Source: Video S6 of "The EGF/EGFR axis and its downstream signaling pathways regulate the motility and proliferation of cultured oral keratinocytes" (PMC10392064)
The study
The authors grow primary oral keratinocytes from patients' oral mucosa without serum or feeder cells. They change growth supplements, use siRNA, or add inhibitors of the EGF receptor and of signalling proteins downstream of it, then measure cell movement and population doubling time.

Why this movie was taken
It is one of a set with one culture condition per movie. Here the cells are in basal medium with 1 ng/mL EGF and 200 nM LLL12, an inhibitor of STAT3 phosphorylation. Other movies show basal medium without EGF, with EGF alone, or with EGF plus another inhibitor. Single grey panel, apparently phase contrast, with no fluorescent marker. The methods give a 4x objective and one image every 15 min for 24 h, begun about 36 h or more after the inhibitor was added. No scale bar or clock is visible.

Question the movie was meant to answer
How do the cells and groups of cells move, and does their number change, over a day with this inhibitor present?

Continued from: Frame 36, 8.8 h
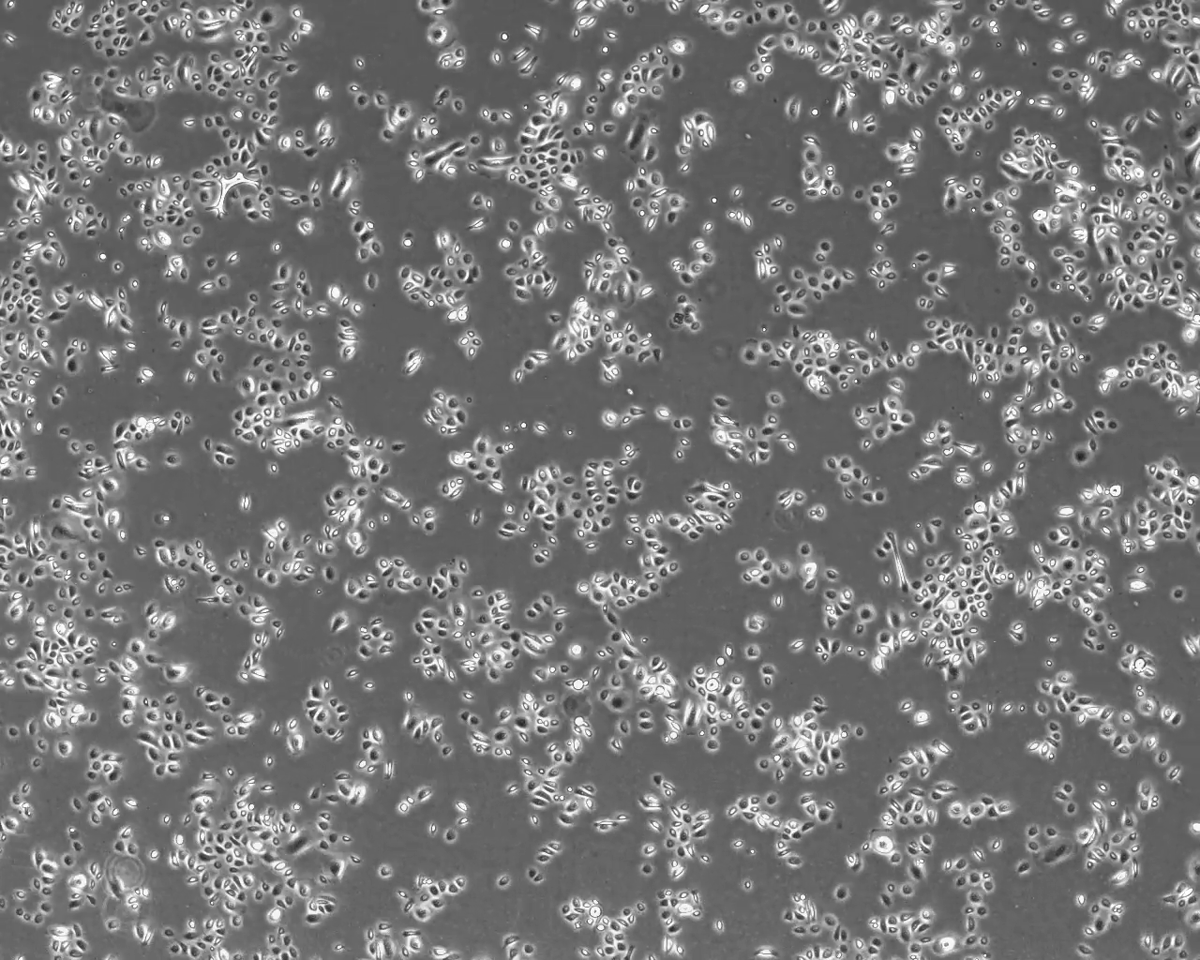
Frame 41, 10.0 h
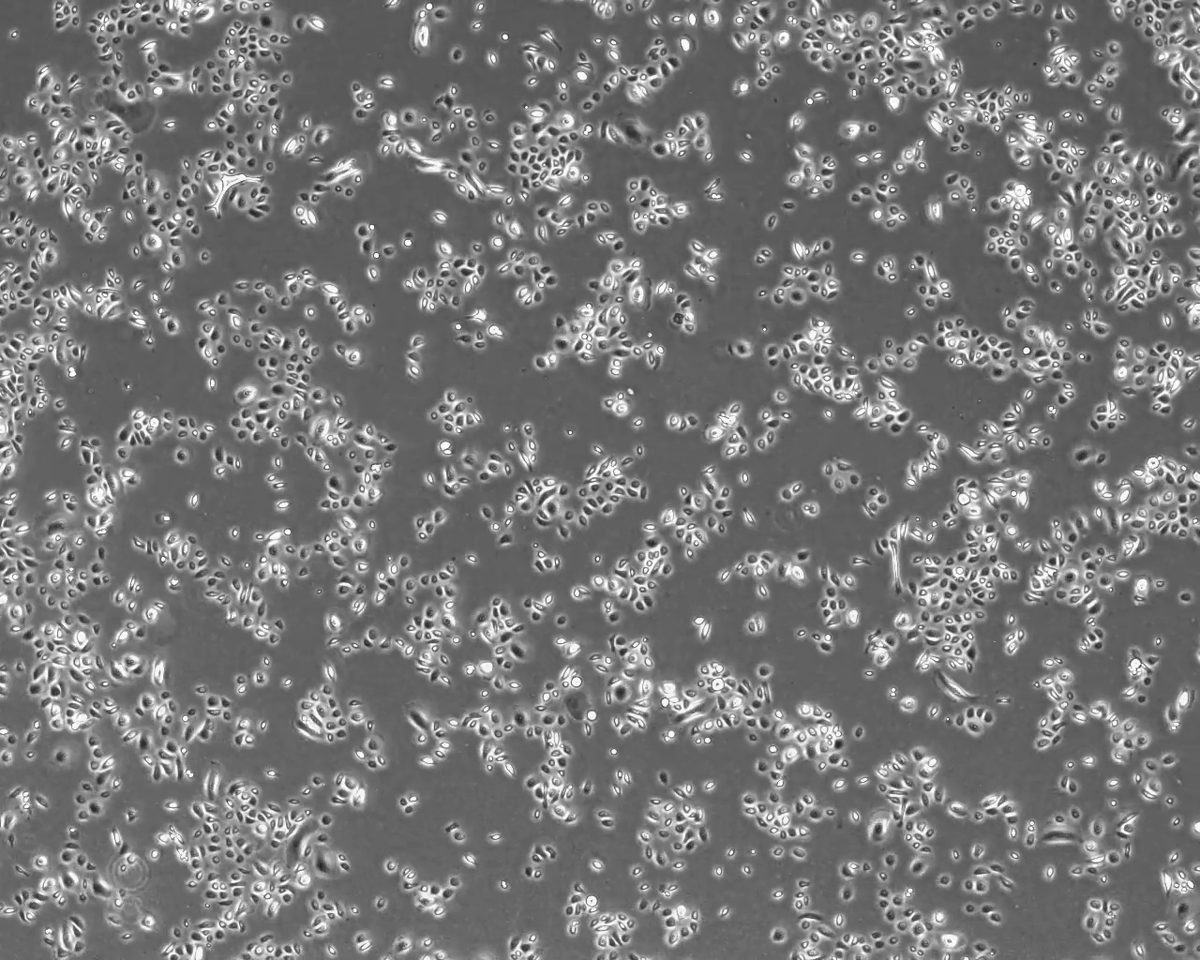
The keratinocytes keep trading links under LLL12, and several near-bridges from 8.8 h have failed. Cells of the arc's lower arm no longer run as a string toward the island holding the long thin cell; from about 9.2 h they gather into a separate crosswise group. The left chain instead bends diagonally and joins a small cluster below it by about 9.8 h. In the centre, the zigzag chain straightens and thickens into a compact band, while its stretched link to the cells below is lost.

Probably a narrow link gives way when its cells repolarise, whereas cells with more neighbours share load across several cadherin contacts; independent crawling could do the same. The rounded cluster beside the dense island loosens by 10 h, so it too was brief.

The long thin cell stays anchored, and newly stretched cells appear at the same island's lower edge. Growth is now measurable, with about a sixth more cells than at the start and roughly 60% of the field occupied. Cells still crawl everywhere, though their steps at equal crowding are somewhat shorter than in the first hour.

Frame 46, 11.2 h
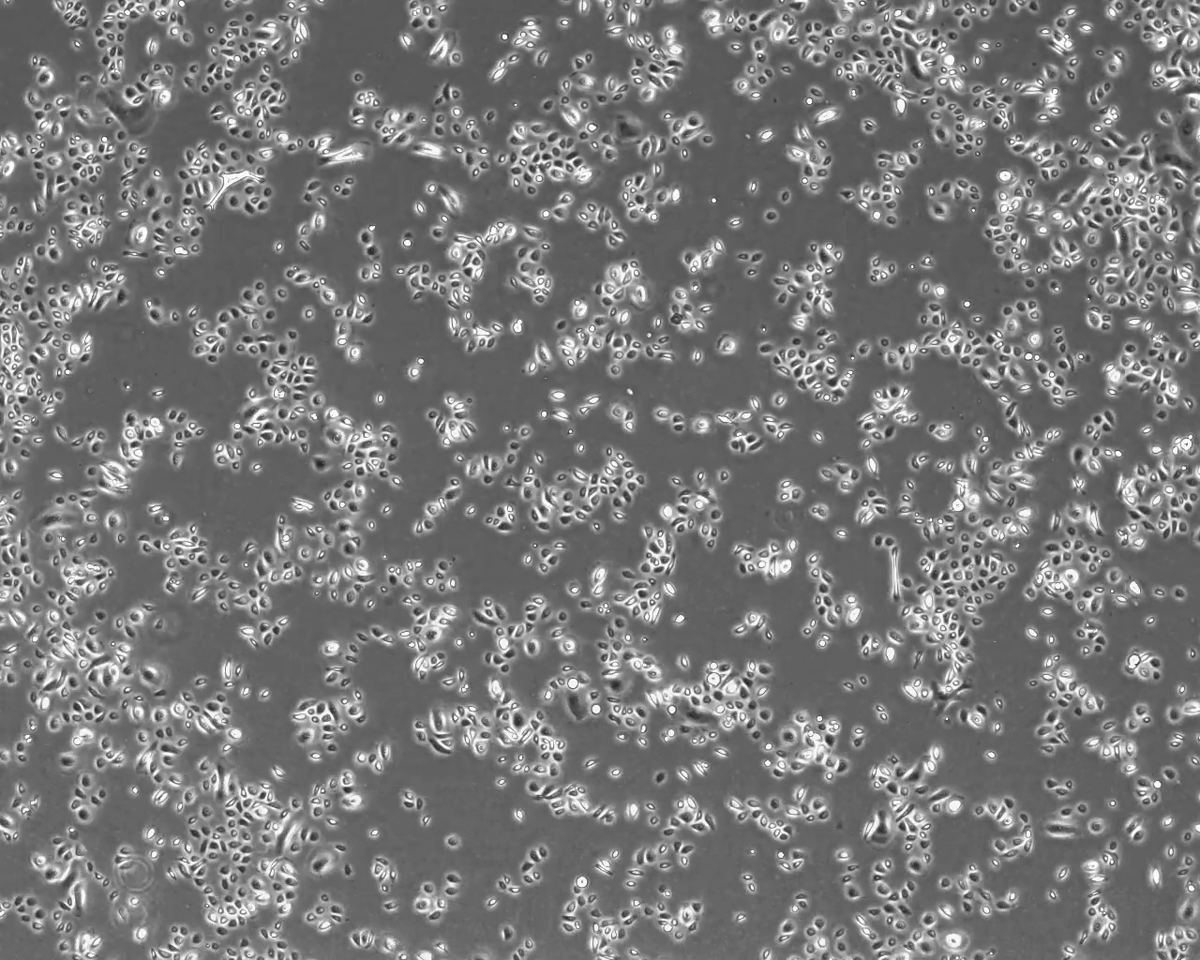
The keratinocytes keep breaking and remaking contacts in LLL12, and this interval mostly shows groups dividing. The diagonal left chain loses its lower cluster by about 10.5 h. Its upper cells then reach a small group above, nearly joining it by 10.8 h, but a gap has opened again by 11.0 h. The detached lower cluster rounds up, then loosens slightly. Probably cells pulling toward opposite ends strain narrow cadherin-linked sites, after which the detached groups contract; cells simply changing direction could also part the chain.

The neighbouring arc instead slopes downward and again sends a sparse string of cells toward the island with the long thin cell. That cell stays anchored, but the newly stretched cells at the island's lower edge are no longer evident, so elongation there was transient. A compact cluster in the lower centre also disperses.

Cell division continues beside this: one rounded cell in a left-hand group splits at about 11.2 h. Cell number is about a fifth above the start. Migration persists, but with steps roughly a tenth to a quarter shorter than in the first hour at equal crowding.

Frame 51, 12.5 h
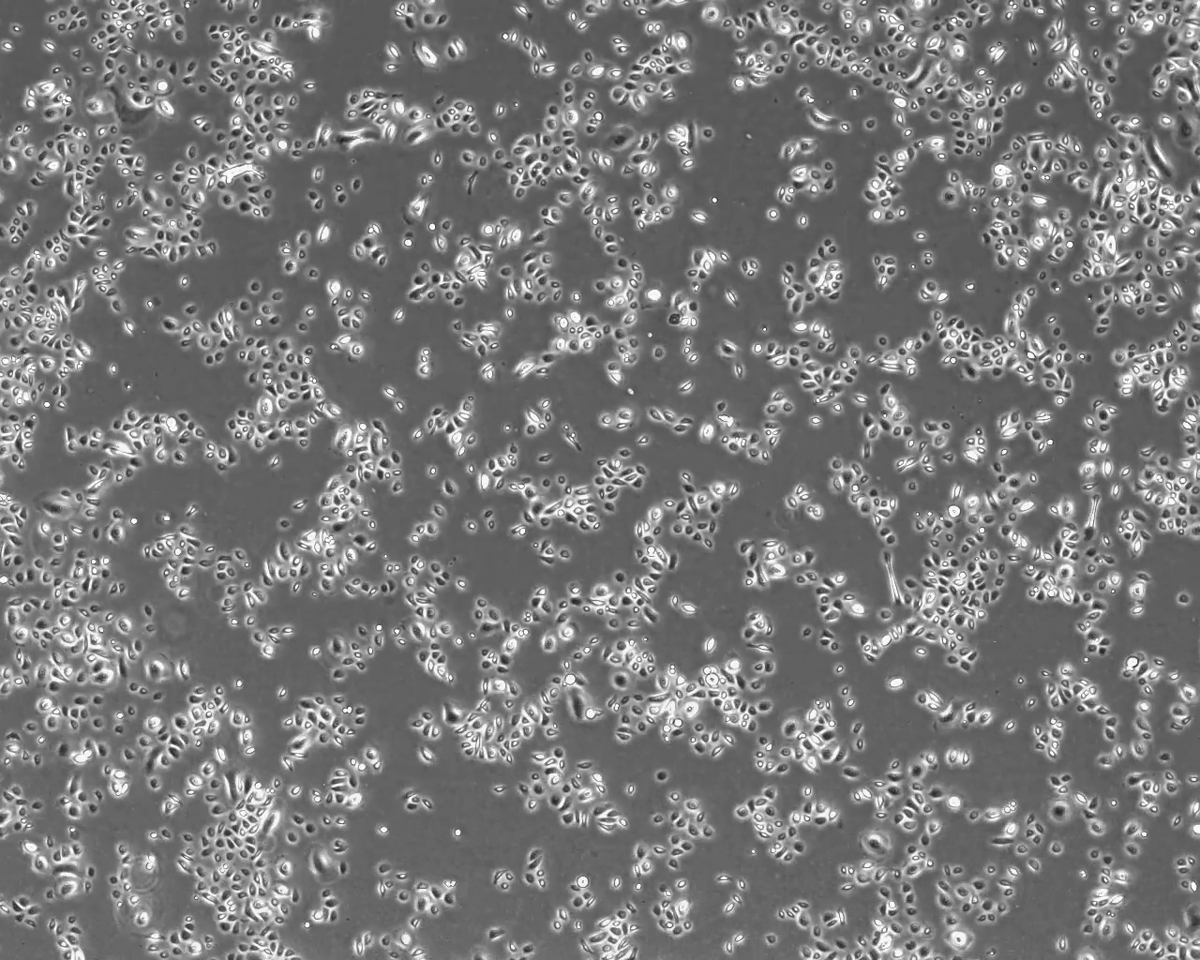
The keratinocytes keep switching contacts in LLL12, and here the sloping arc changes partners within half an hour. By 12.0 h its left end has sent a line of cells down to a small cluster below. That arm is broken at 12.2 h, while nearby cells lie toward the left chain, leaving only narrow gaps at 12.5 h. Another arm now reaches from its other side toward the dense island. Probably protrusive cells lead each arm and cadherin contacts hold only while neighbours pull compatibly; independent crawling could look similar.

Far to the right, a cell elongates from about 11.8 h into a thin bridge between a column of cells and the island below, suggesting traction at both ends. The older long thin cell stays anchored, with a cell string now near its upper end. In the upper left, a three-armed cell shortens into a bar, consistent with arm retraction.

One large, bright central cell changes shape quickly: oval with a thin rim at 11.8–12.0 h, flattened at 12.2 h and round at 12.5 h. That suggests rounding and respreading rather than mitosis. True division is seen elsewhere, where a round cell splits at 12.2 h. Cell number is about a quarter above the start, while steps at equal crowding are a fifth or less shorter.

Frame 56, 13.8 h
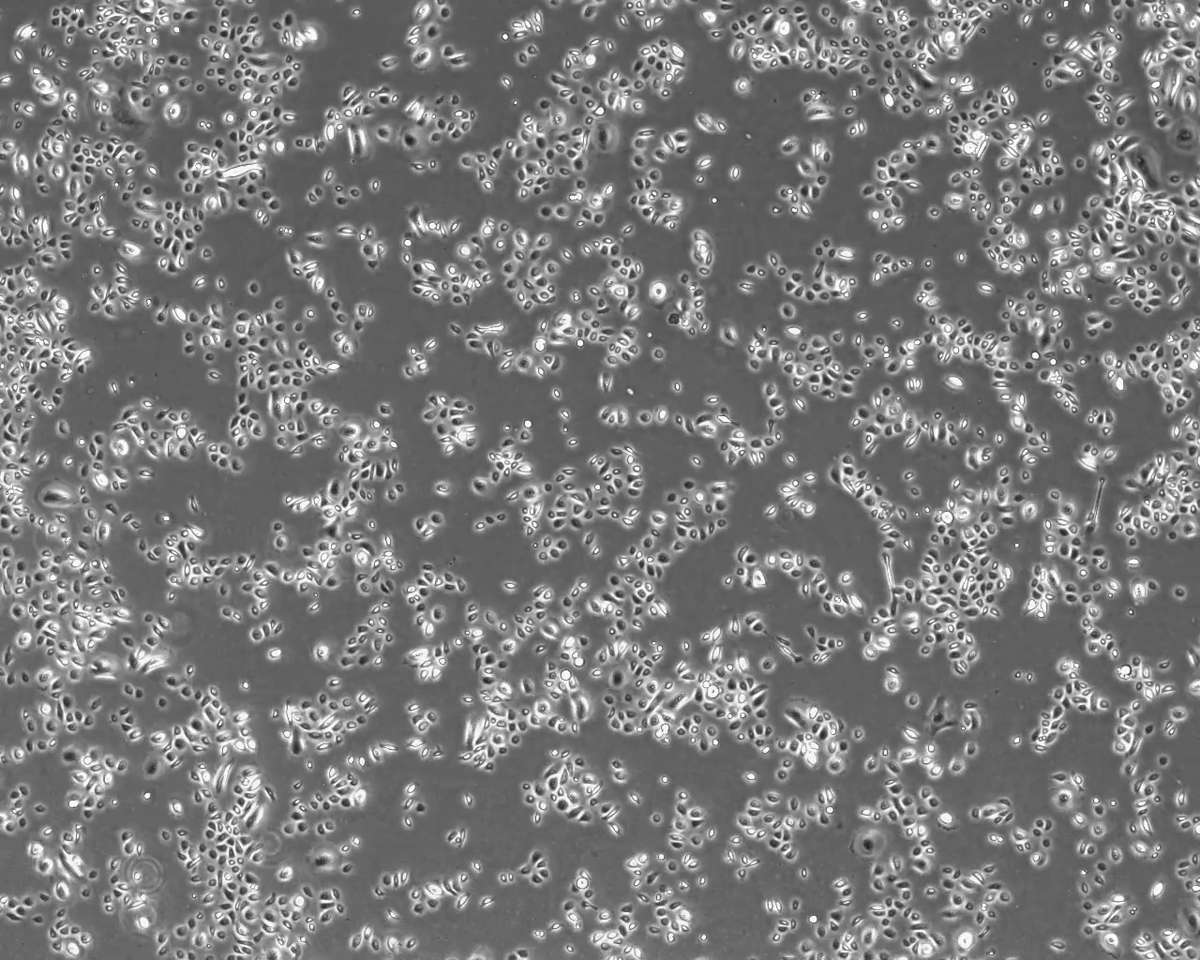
The keratinocytes keep turning over their contacts in LLL12, but a few stretched cells now outlast the groups around them. The arm that the arc had extended toward the dense island shortens by about 13.0 h into a small cluster on the arc's upper edge. By 13.8 h the arc itself has thinned, with cells strung out below it. In contrast, the thin bridge cell at far right persists and lengthens while the column above it breaks into smaller groups. It probably stays anchored at both ends as its neighbours move, with slow adhesion turnover at its rear.

The older long thin cell also remains, still in line with the cell string above it. Its island draws out lengthwise and merges with cells above, probably by crawling and new cadherin contacts.

The large bright central cell flattens and stretches with a thin leading rim at 13.0–13.5 h, then rounds again by 13.8 h without splitting, so it is alive and cycling between spread and contracted shapes. Elsewhere a small rounded cell does cleave at 13.8 h. Cell number is about a quarter above the start. Migration continues, with steps about a fifth to a quarter shorter at equal crowding than in the first hour.

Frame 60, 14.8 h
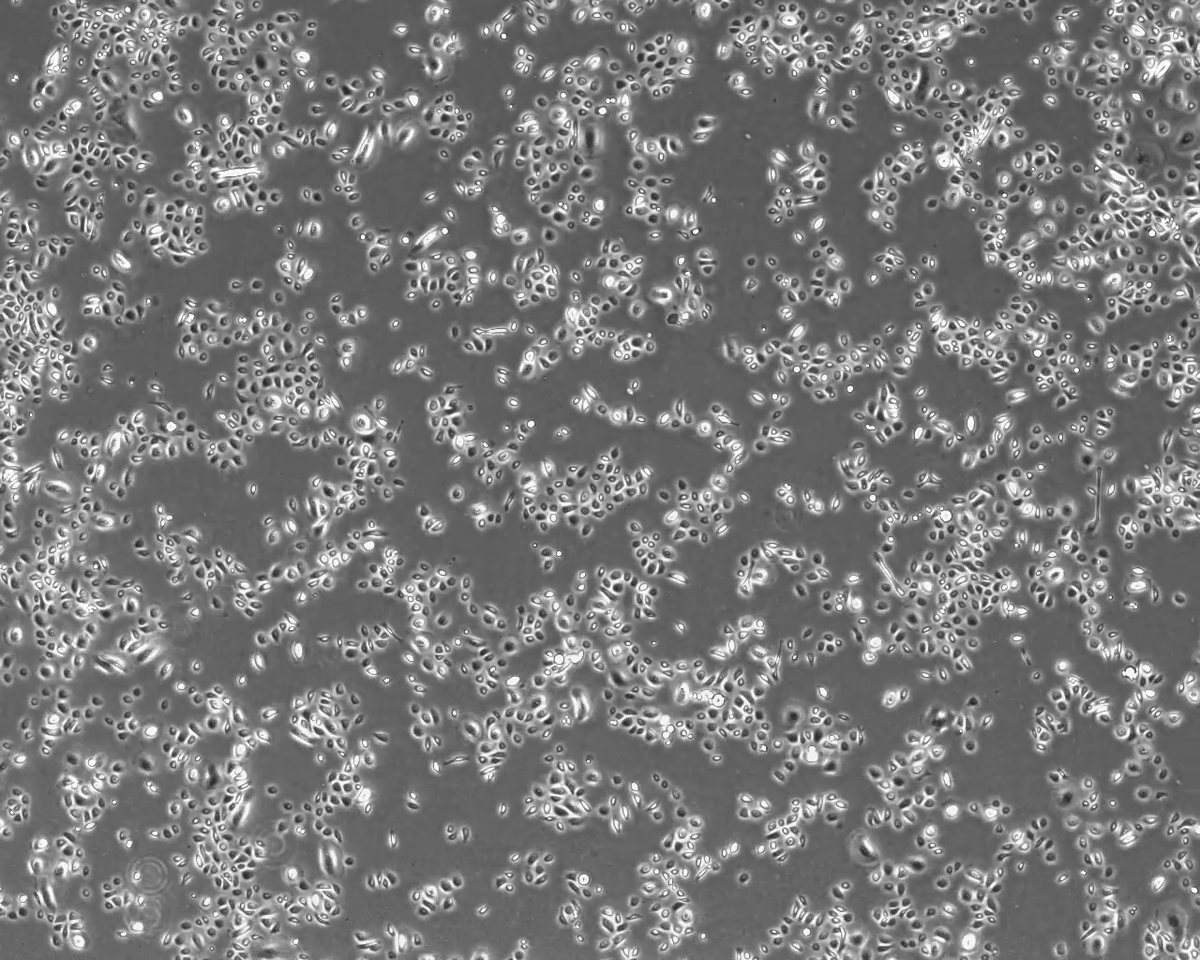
The keratinocytes keep swapping links in LLL12, and a connection can form and fail within half an hour. By 14.0–14.2 h the arc has a string of cells down to the cluster below it. That string is gone by 14.5 h, while the neighbouring left chain draws out toward the arc and almost reaches it. Meanwhile the central chain sends an arm down to the island beneath it, nearly joining by 14.8 h. Probably short-lived protrusions and cadherin contacts set this exchange, though independent crawling could also do so.

The older long thin cell is less fixed than it seemed: it tilts and shortens as the string above it thins, consistent with reduced pull or partial release at one end. The far-right bridge cell stays long and thin.

The large bright central cell lengthens from about 14.5 h and turns to a new axis by 14.8 h, again respreading as one cell. In the lower right a smaller cell follows the other course: round at 13.8–14.0 h, two daughters at 14.2 h, both spreading by 14.5 h. Cell number is nearly a third above the start. Migration persists with steps about a fifth to a quarter shorter than in the first hour.

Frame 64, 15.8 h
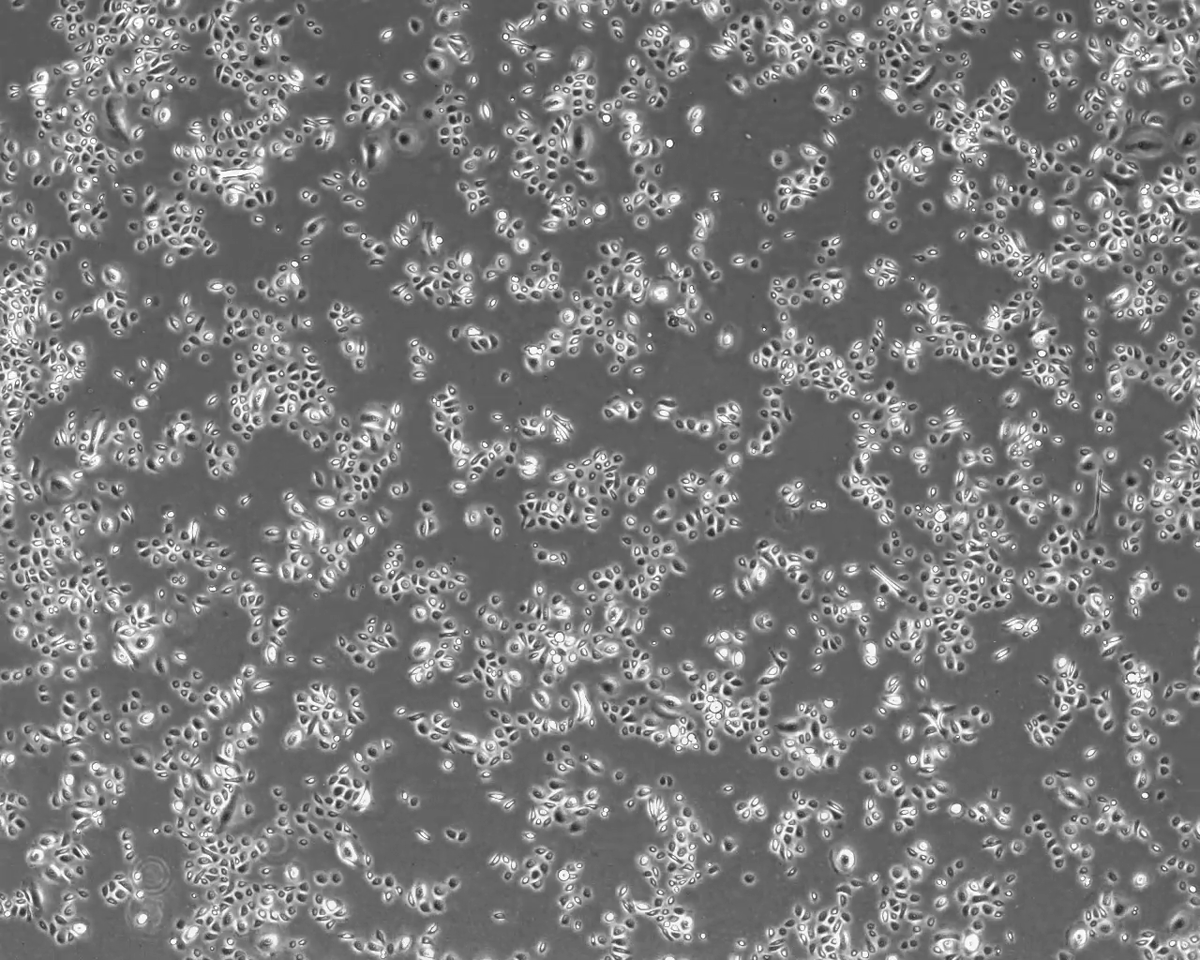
The keratinocytes still split and regroup in LLL12, and neighbouring groups take opposite courses. Left of the central island, a diagonal chain almost touches the island's upper edge until about 15.2 h, then gathers into a compact cluster, leaving a clear gap by 15.8 h. Below, cells hanging from the island draw together with a small outlying group into a thin band as space opens above them. A bundle of spindles further left shortens into a rounded cluster, while the compact cluster beneath the island loosens. Probably spindles retract and pull on cadherin contacts where groups tighten, and crawling outpaces cohesion where they loosen; independent turns could look similar.

Bright round cells sit together over the island's core, perhaps poorly attached or dying, but roundness alone does not mean death: one small round cell on the right cleaves into two at 15.2 h. The large bright central cell has respread and rounded once more by 15.8 h, still undivided. The far-right bridge cell persists, and the older long cell tilts further. Cell number is about a third above the start. Migration continues, with steps roughly a quarter shorter than in the first hour at equal crowding.

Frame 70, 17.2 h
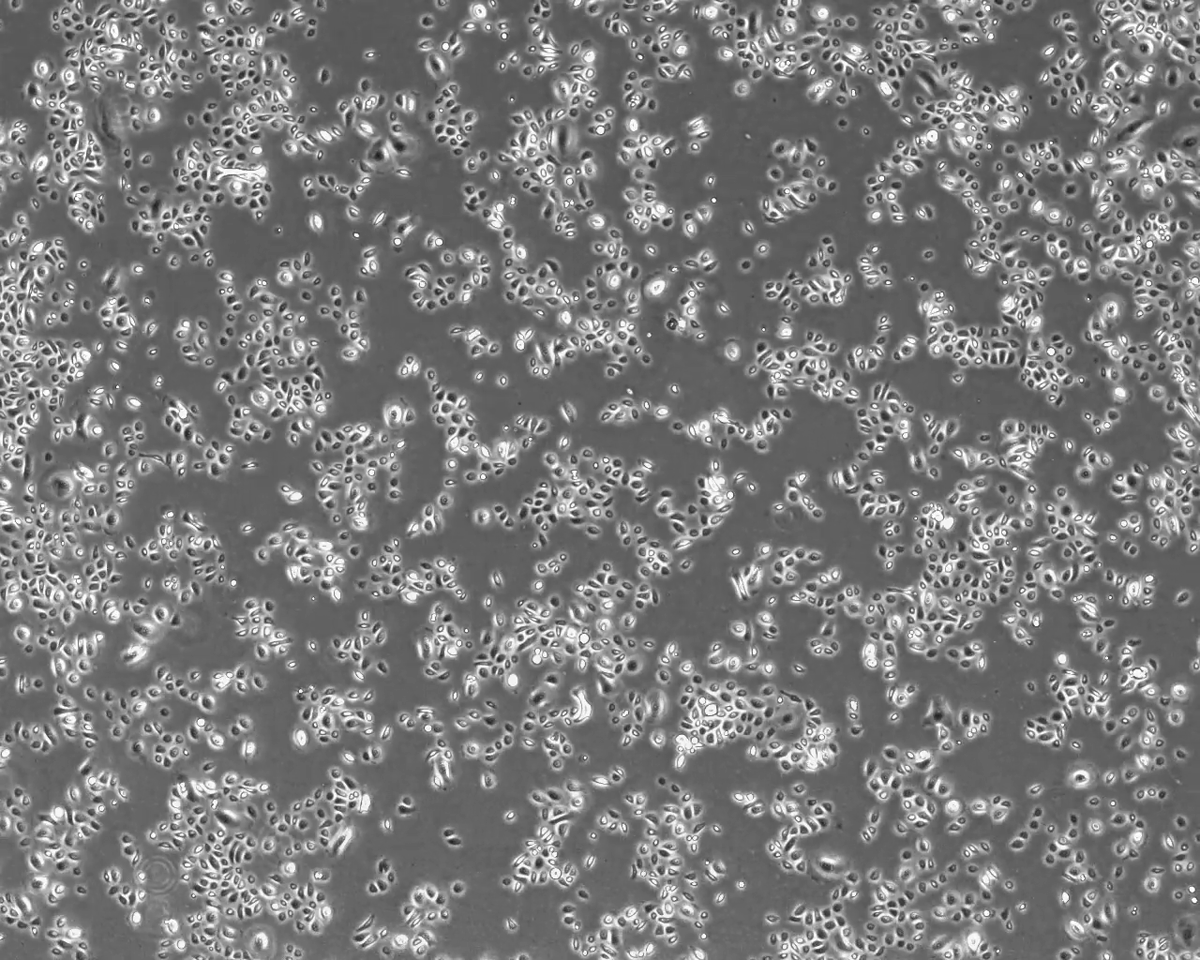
The keratinocytes still trade partners in LLL12, and tightening and scattering run side by side. Left of centre, a thinning chain links two islands until about 16.5 h. It then breaks, and by 17.2 h the lower island has gathered into a compact cluster with a clear gap above. Nearby, an arc of cells curving around bare substrate breaks down by 17.0 h as part of it bunches up. A rosette just below loosens instead. Probably retraction and cadherin contacts draw cells together once a narrow link fails, though independent turns could do the same.

In the lower centre, two groups close around a large flat cell to form one oval island; this well-spread cell may be a slow-moving anchor.

Neither long thin cell can be made out clearly at 17.2 h, so their stretched attachments were probably long-lived rather than permanent. The large bright central cell spreads, then draws into an oval by 17.2 h, continuing its shape cycle without dividing. At the left edge a small rounded cell splits at 17.2 h. Cell number is over a third above the start. The cells keep moving, with steps roughly a quarter shorter than in the first hour at equal crowding.

